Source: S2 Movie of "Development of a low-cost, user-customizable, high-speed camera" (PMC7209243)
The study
The authors build an inexpensive standalone camera from a monochrome PYTHON 1300 CMOS sensor and a Zynq-7000 chip, and try it on several recording tasks, including mounting it on microscopes to film the nematode Caenorhabditis elegans.

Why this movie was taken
It is one of a set of test recordings of worm behaviours; this one is captioned as thrashing. Adult animals were filmed on a Zeiss Nomarski microscope or a Leica stereomicroscope; which one was used here is not stated. The strain is not given for this movie (the study used wild-type N2 and two GFP reporter strains). It is a single greyscale transmitted-light view with one worm and no fluorescent marker shown. It was recorded at 211 frames per second (210 in the figure legend) and slowed to 30 for playback; about half of the frames in the file are repeats. There is no printed clock or scale bar; adults are about 1 mm long. The paper does not identify the specks, blurred spot or grey areas around the worm.

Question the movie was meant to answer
How do the worm's body shape and position change over time at this frame rate, and how clearly can each movement be followed?

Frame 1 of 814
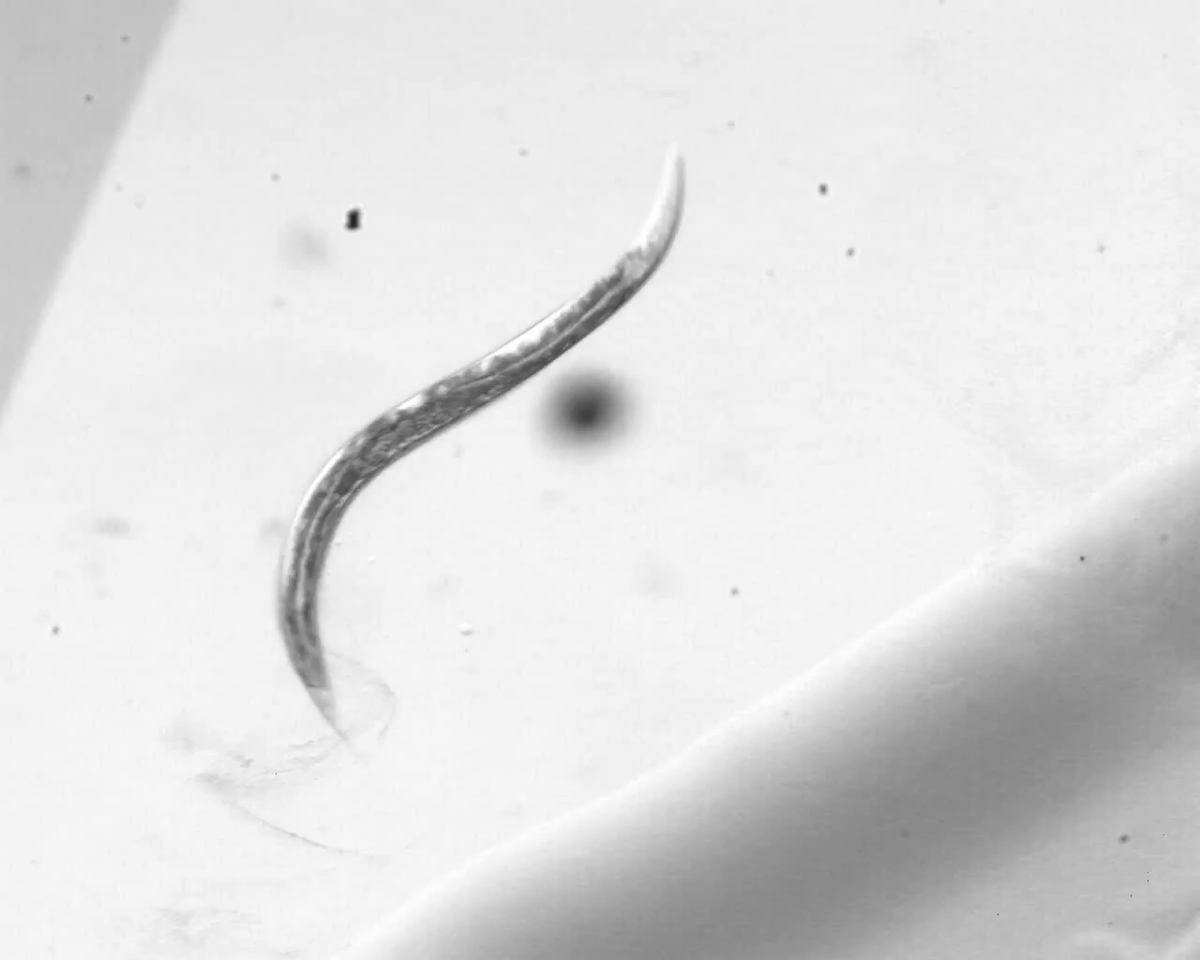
A single *C. elegans* is held in a shallow S, its body wall bent in opposite directions toward its two ends with a straighter midbody between. The clear, blunt end is probably the head: its translucent stretch fits the pharynx, ending in a pale rounded area, perhaps the terminal bulb, where the dark, granular intestine begins. The opposite end narrows to a tapered tail.

From other work, the worm bends using 95 body-wall muscle cells in four longitudinal strips, working against a pressurised body and elastic cuticle. Cholinergic motor neurons contract one side while GABAergic neurons relax the other, and stretch feedback helps pass each bend along the body. The worm lies on its side, so these dorsoventral bends appear in the image plane.

Swimming worms typically make broad C-shaped bends at about 2 Hz, whereas crawlers make slower, tighter S-waves. With half the frames repeated, the file covers roughly two seconds, enough for a few swimming cycles, and tests whether each bend can be followed.

The body outline is sharp, so the posture is well resolved. This S could be a moment between thrashes or a crawling-type wave; one frame cannot show direction, speed or which muscles are active.

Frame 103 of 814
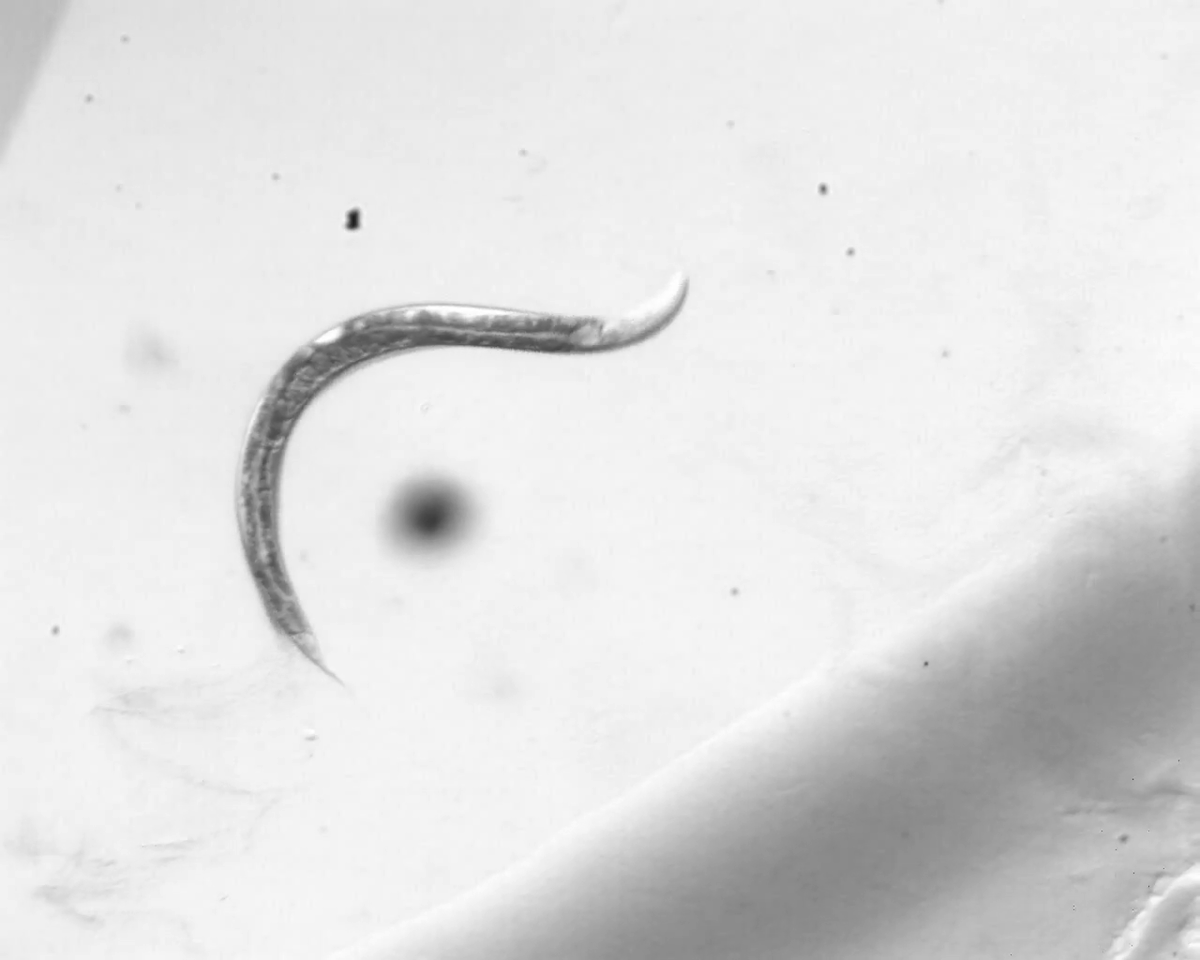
The worm is swimming forward: the bends start at the head and travel toward the tail. The opening S was therefore a passing phase. Its anterior bend moved back through the midbody as the head swung to the opposite side. That new bend then grew into a broad C spanning most of the body. It now sits in the middle and rear, while the pharyngeal region already curls back the other way.

This is about 0.85 of a cycle in 0.24 s, if half the frames are repeats, so the period is near 0.28 s (about 3.5 Hz). That is quicker than the usual 2 Hz, so the rate stays tentative. The head-to-tail direction fits stretch feedback from each bent segment recruiting the next, though neural activity isn't visible. Debris and the blurred dark spot shift together, probably because the stage is being moved, while several sharp specks stay put and are probably dust in the optics. Measured against the debris, the body moves headward by about a fifth of its length, so the strokes give net forward thrust.

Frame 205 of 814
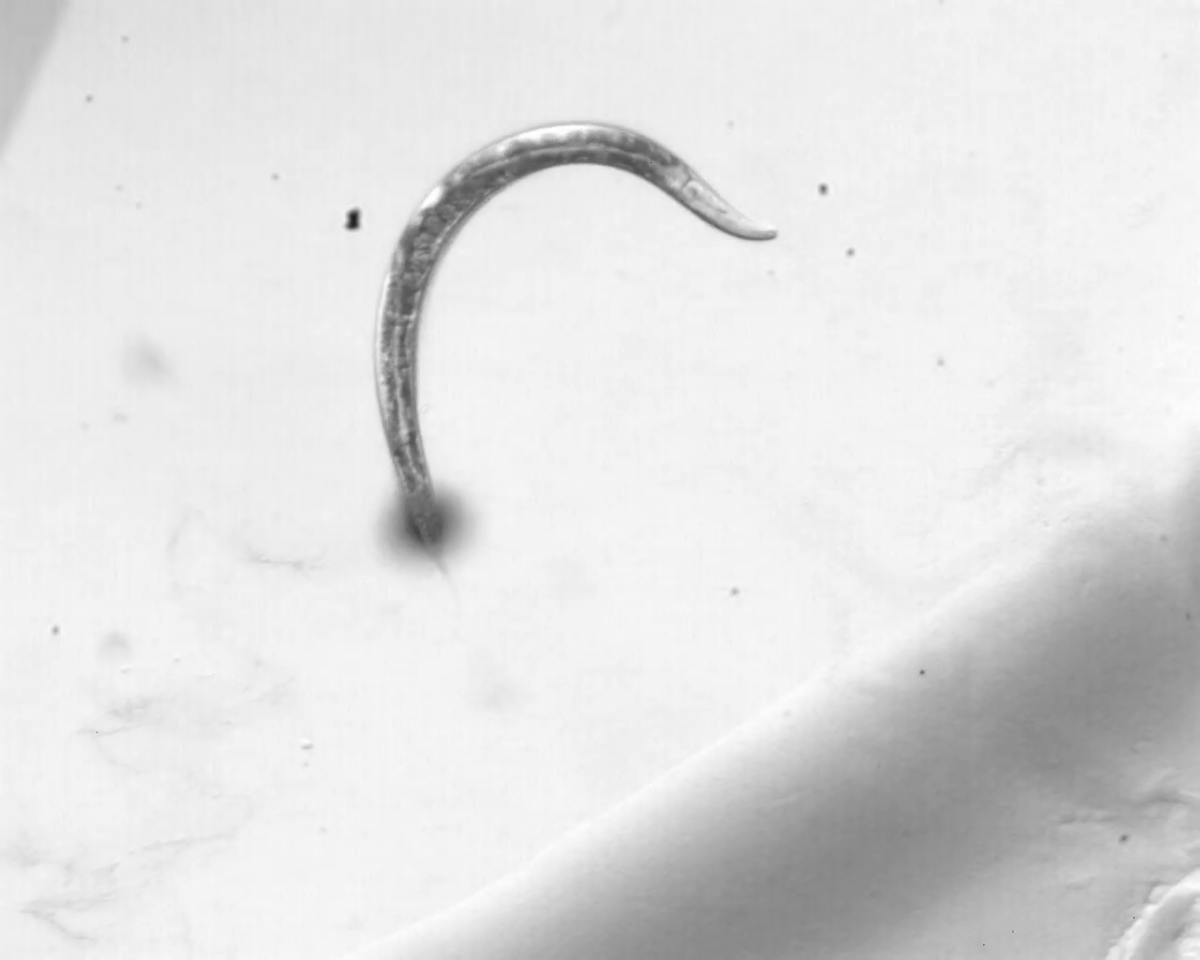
The worm makes nearly one more full swimming stroke, first bending hard to one side and then to the other. The head's curl grows into a deep bend that passes through the midbody to the tail, while the neck swings back and starts the opposite C. That C now spans the front and middle of the body, with the head tip just flicking back the other way, so the worm is slightly short of its last phase. The period is therefore near 0.28 s, which again points to a rate above 2 Hz.

A clear patch at midbody, perhaps the vulval region, lies inside the first bend and outside the second. If so, ventral muscle probably shortened first, then dorsal, each while the opposite side relaxed.

The debris and the blurred dark spot barely shift this time, so the advance of roughly a quarter of a body length headward is the worm's own. Head-to-tail waves push liquid backward, so alternating bends give net forward thrust.

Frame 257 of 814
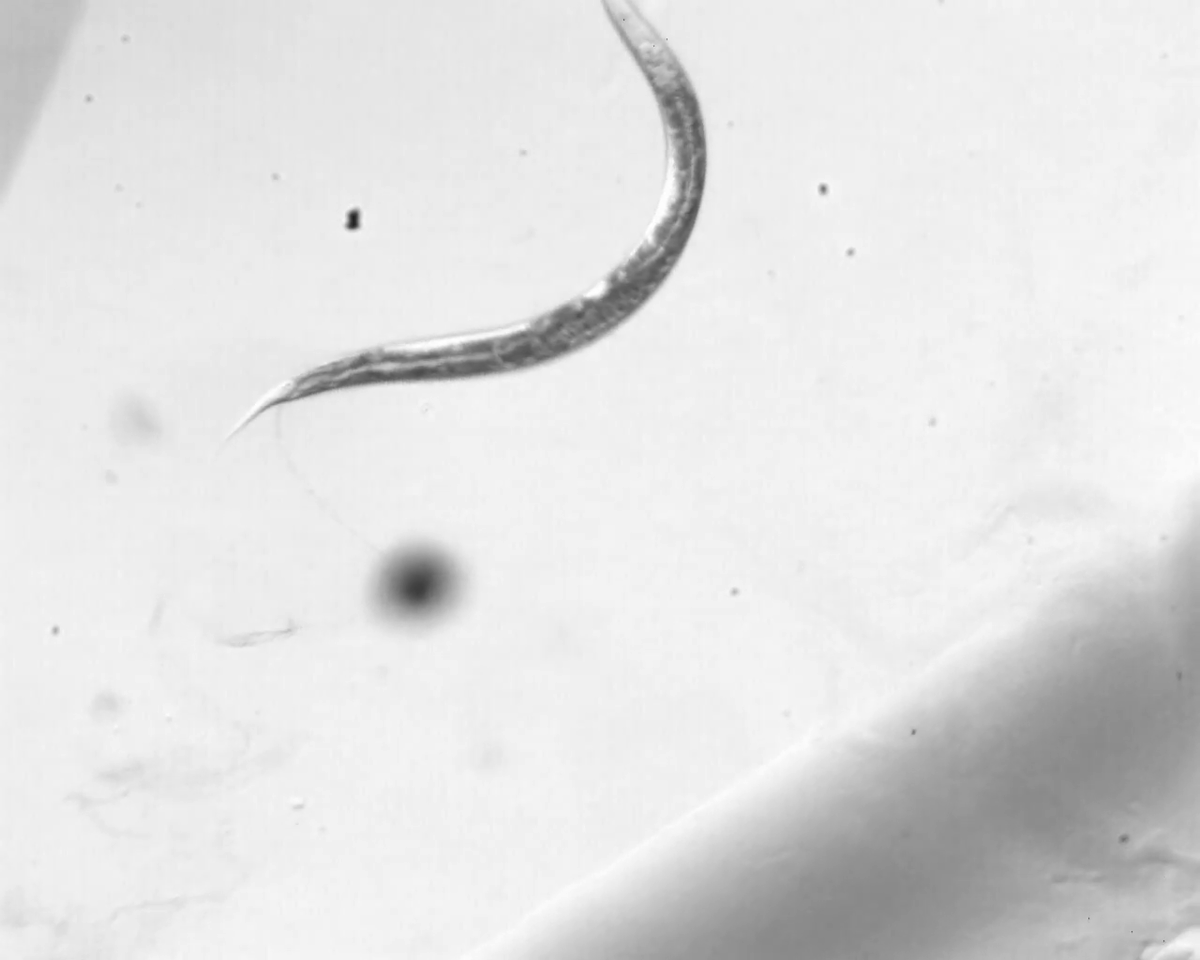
The worm makes the opposite half of its stroke, ending in nearly the mirror-image posture. The head reverses first, quickly curling to the other side while midbody and rear keep the old C. The curl then broadens into a new bend through the front and middle, pushing the old one into the tail, its only remaining trace. This order again supports a wave passed from front to back. The pale midbody patch moves from the outside to the inside of the curve, so muscle on that side (ventral, if it is the vulva) probably shortens while the other relaxes. The half-stroke takes about 0.12 s.

A thin strand joins the base of the tail to the dark spot, but the spot shifts only with other sample material, so the worm isn't visibly towing it; probably the stage moved. Against that material the body advances roughly a tenth of its length, in keeping with about a quarter per full stroke. The head tip now lies outside the view.

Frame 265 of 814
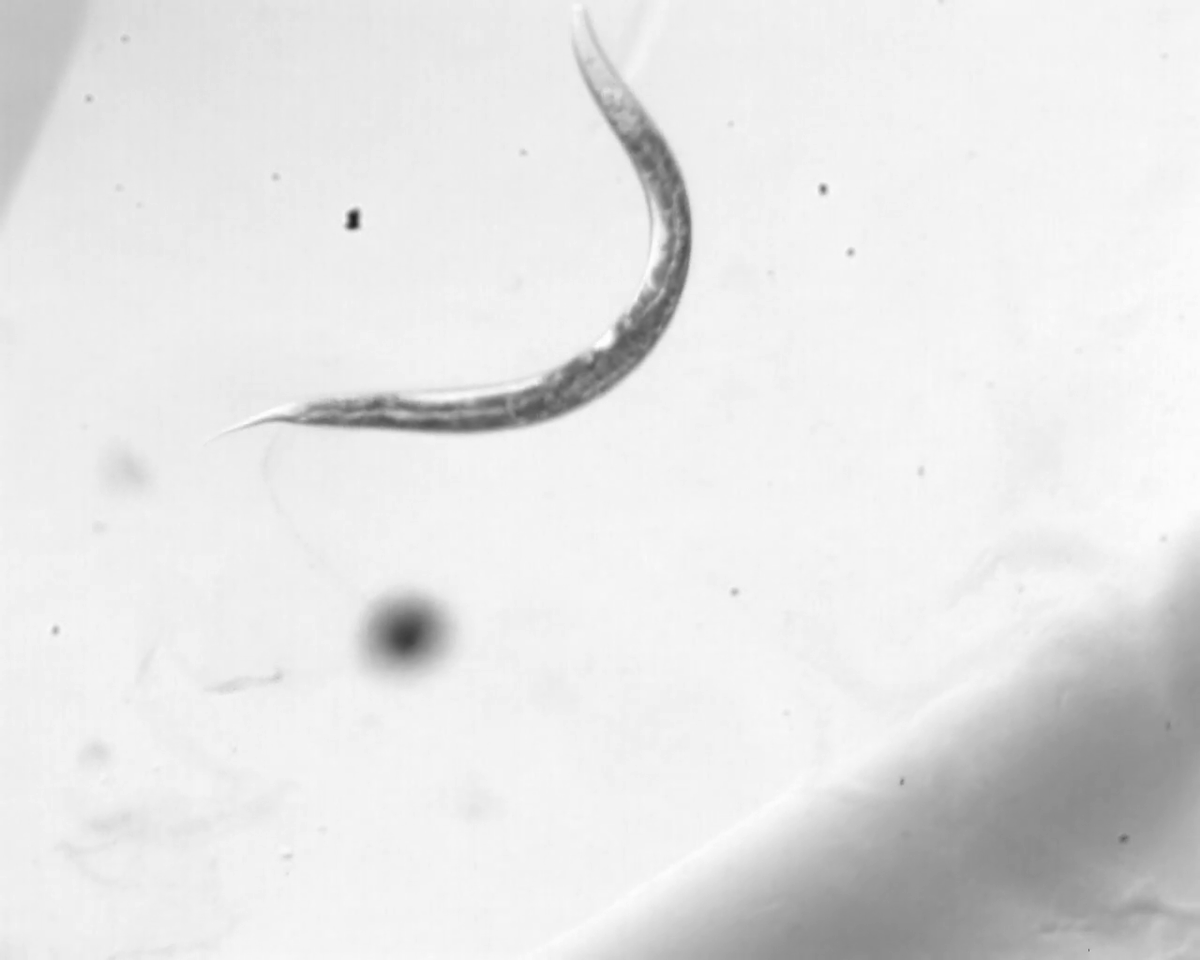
The worm carries the same stroke a little further in about 20 ms, less than a tenth of a cycle: the C tightens through the front and middle and spreads rearward as the old opposite bend leaves the tail. The hooked tail tip swings into line with the rear body. The pale patch stays on the inner side, so muscle there (ventral, if this is the vulva) probably keeps shortening as contraction spreads tailward.

The head tip, back in view mainly because the sample has shifted, already turns slightly against the main C. The next bend is therefore probably starting while this one still deepens, as expected if head motor circuits lead the rhythm. Relative to the dark spot, the midbody patch shifts only about 3% of body length, while neck and tail also move relative to it, so this interval is mostly bending with little net advance. The strand's upper end partly follows the tail base while the spot does not, suggesting attachment or liquid drag.

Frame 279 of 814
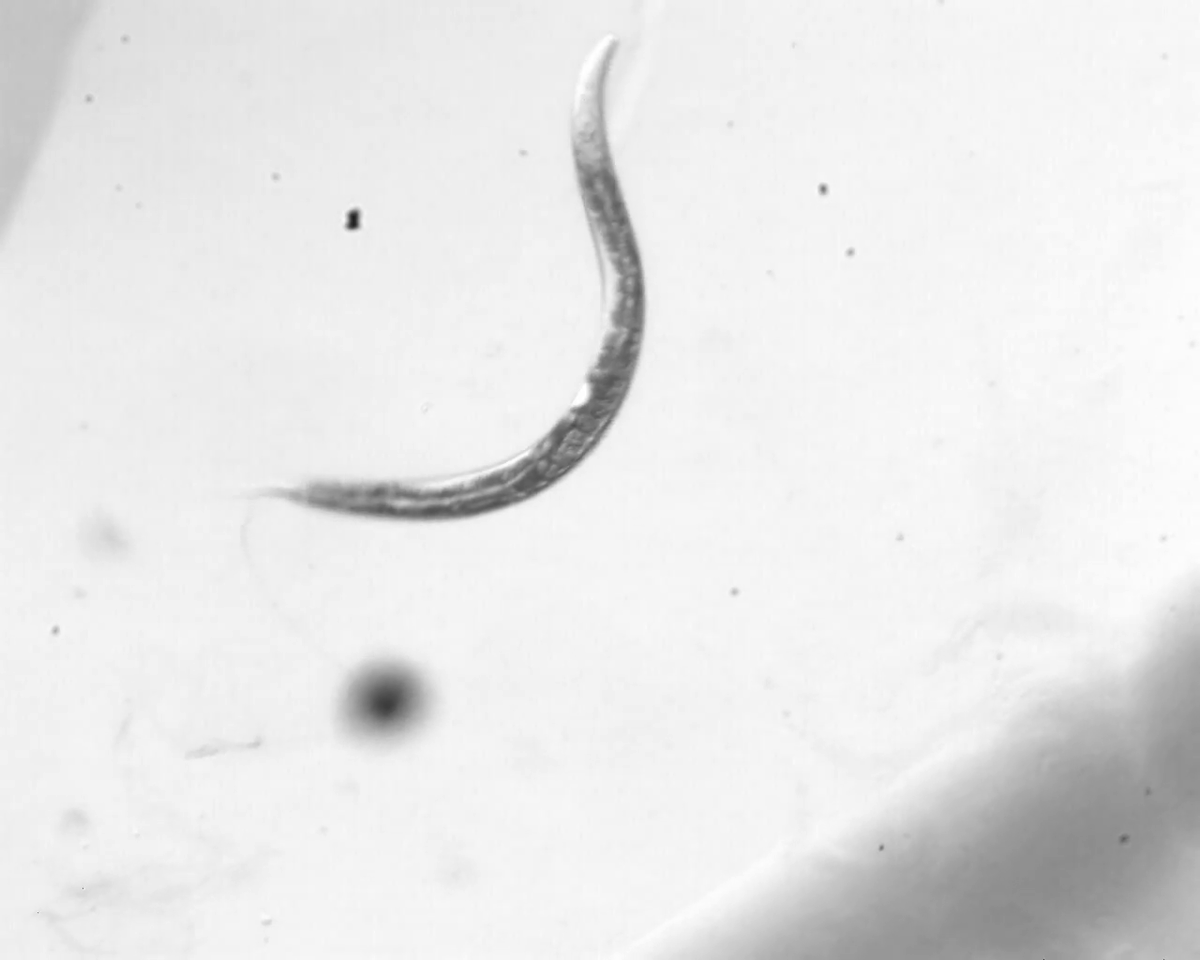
The worm moves into the next half-stroke: over about 33 ms, roughly an eighth of a cycle, the head's slight counter-turn becomes a clear curl against the main C. The neck straightens next, while the old bend slides back until its peak lies near the pale midbody patch. Head muscle on the opposite side (dorsal, if the patch is the vulva) is probably shortening already, while midbody muscle still holds the earlier contraction. The two bends coexist in a front-to-back sequence, which supports a travelling wave over whole-body flexing.

Measured against the dark spot, the midbody patch advances only about 2% of body length, while head and tail each swing about 8%, so most of the motion is still bending. The tail end blurs while the midbody stays sharp; the tail is by far the fastest-moving part here, so the blur probably comes from its speed and is no sign that it leaves the focal plane. The strand now travels with the spot as the tail slides past, so any attachment to the worm was weak or brief.

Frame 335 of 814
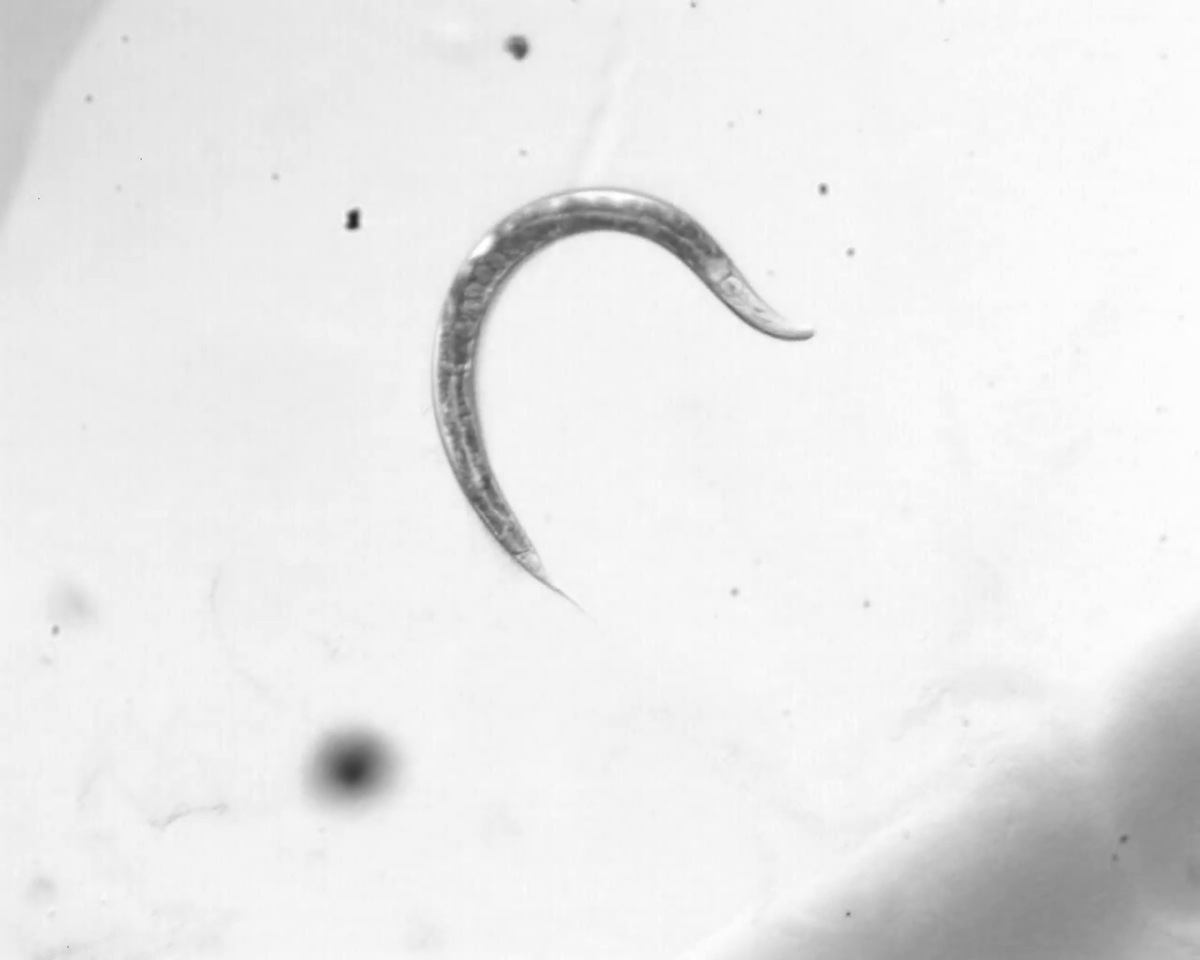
The worm completes another half-stroke in about 0.13 s, once more close to a mirror image of its starting posture. The head curl deepens first and spreads through the neck, while the old bend shrinks into the rear and leaves by the tail. Only then do midbody and rear join the new C, putting the pale patch on its outer side. Muscle on the opposite side (dorsal, if the patch is the vulva) has therefore probably shortened in sequence from front to back. Late on, while the midbody C is nearly steady, the head hooks the other way, so the next bend has already begun.

Against the sample debris, the body as a whole advances roughly an eighth of its length, supporting the earlier estimate of about a quarter per full stroke. The strand stays with the spot as the tail swings clear, so it is not attached to the worm by now. The tail tip sharpens as its swing slows at the end of the bend. A rounded pharyngeal structure, probably the terminal bulb, strengthens the head identification.

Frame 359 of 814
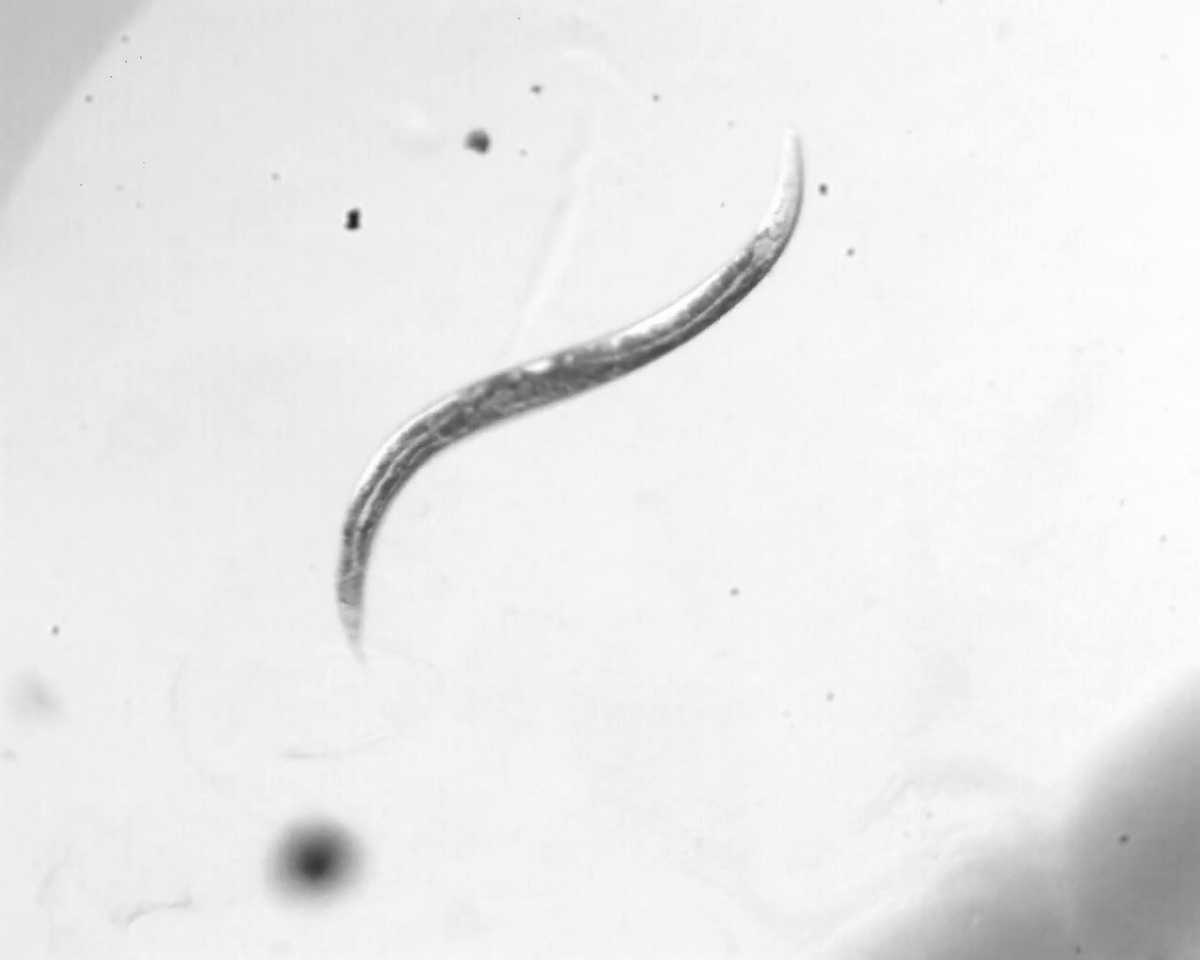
The worm passes through the mid-phase of its stroke. In about 57 ms the small head hook grows into an anterior bend toward the side bearing the pale patch, and the old C retreats to the rear. The midbody straightens between them, so the broad C becomes a shallow S much like the opening posture. Muscle on the patch side (ventral, if this is the vulva) is probably shortening in front, while the opposite muscle still holds the rear.

The point where curvature reverses moves from near the terminal bulb to the patch, roughly a third of the body. At a 0.28 s period that implies a wave longer than the worm (about 1.7 body lengths), typical of swimming rather than crawling (PMC4277086). Against the sample debris, the head sweeps about 40% of body length while the body as a whole advances under a tenth. The tail tip blurs again as it sweeps quickly sideways. Rounded bodies just behind the patch, perhaps eggs, modestly support a vulval location.

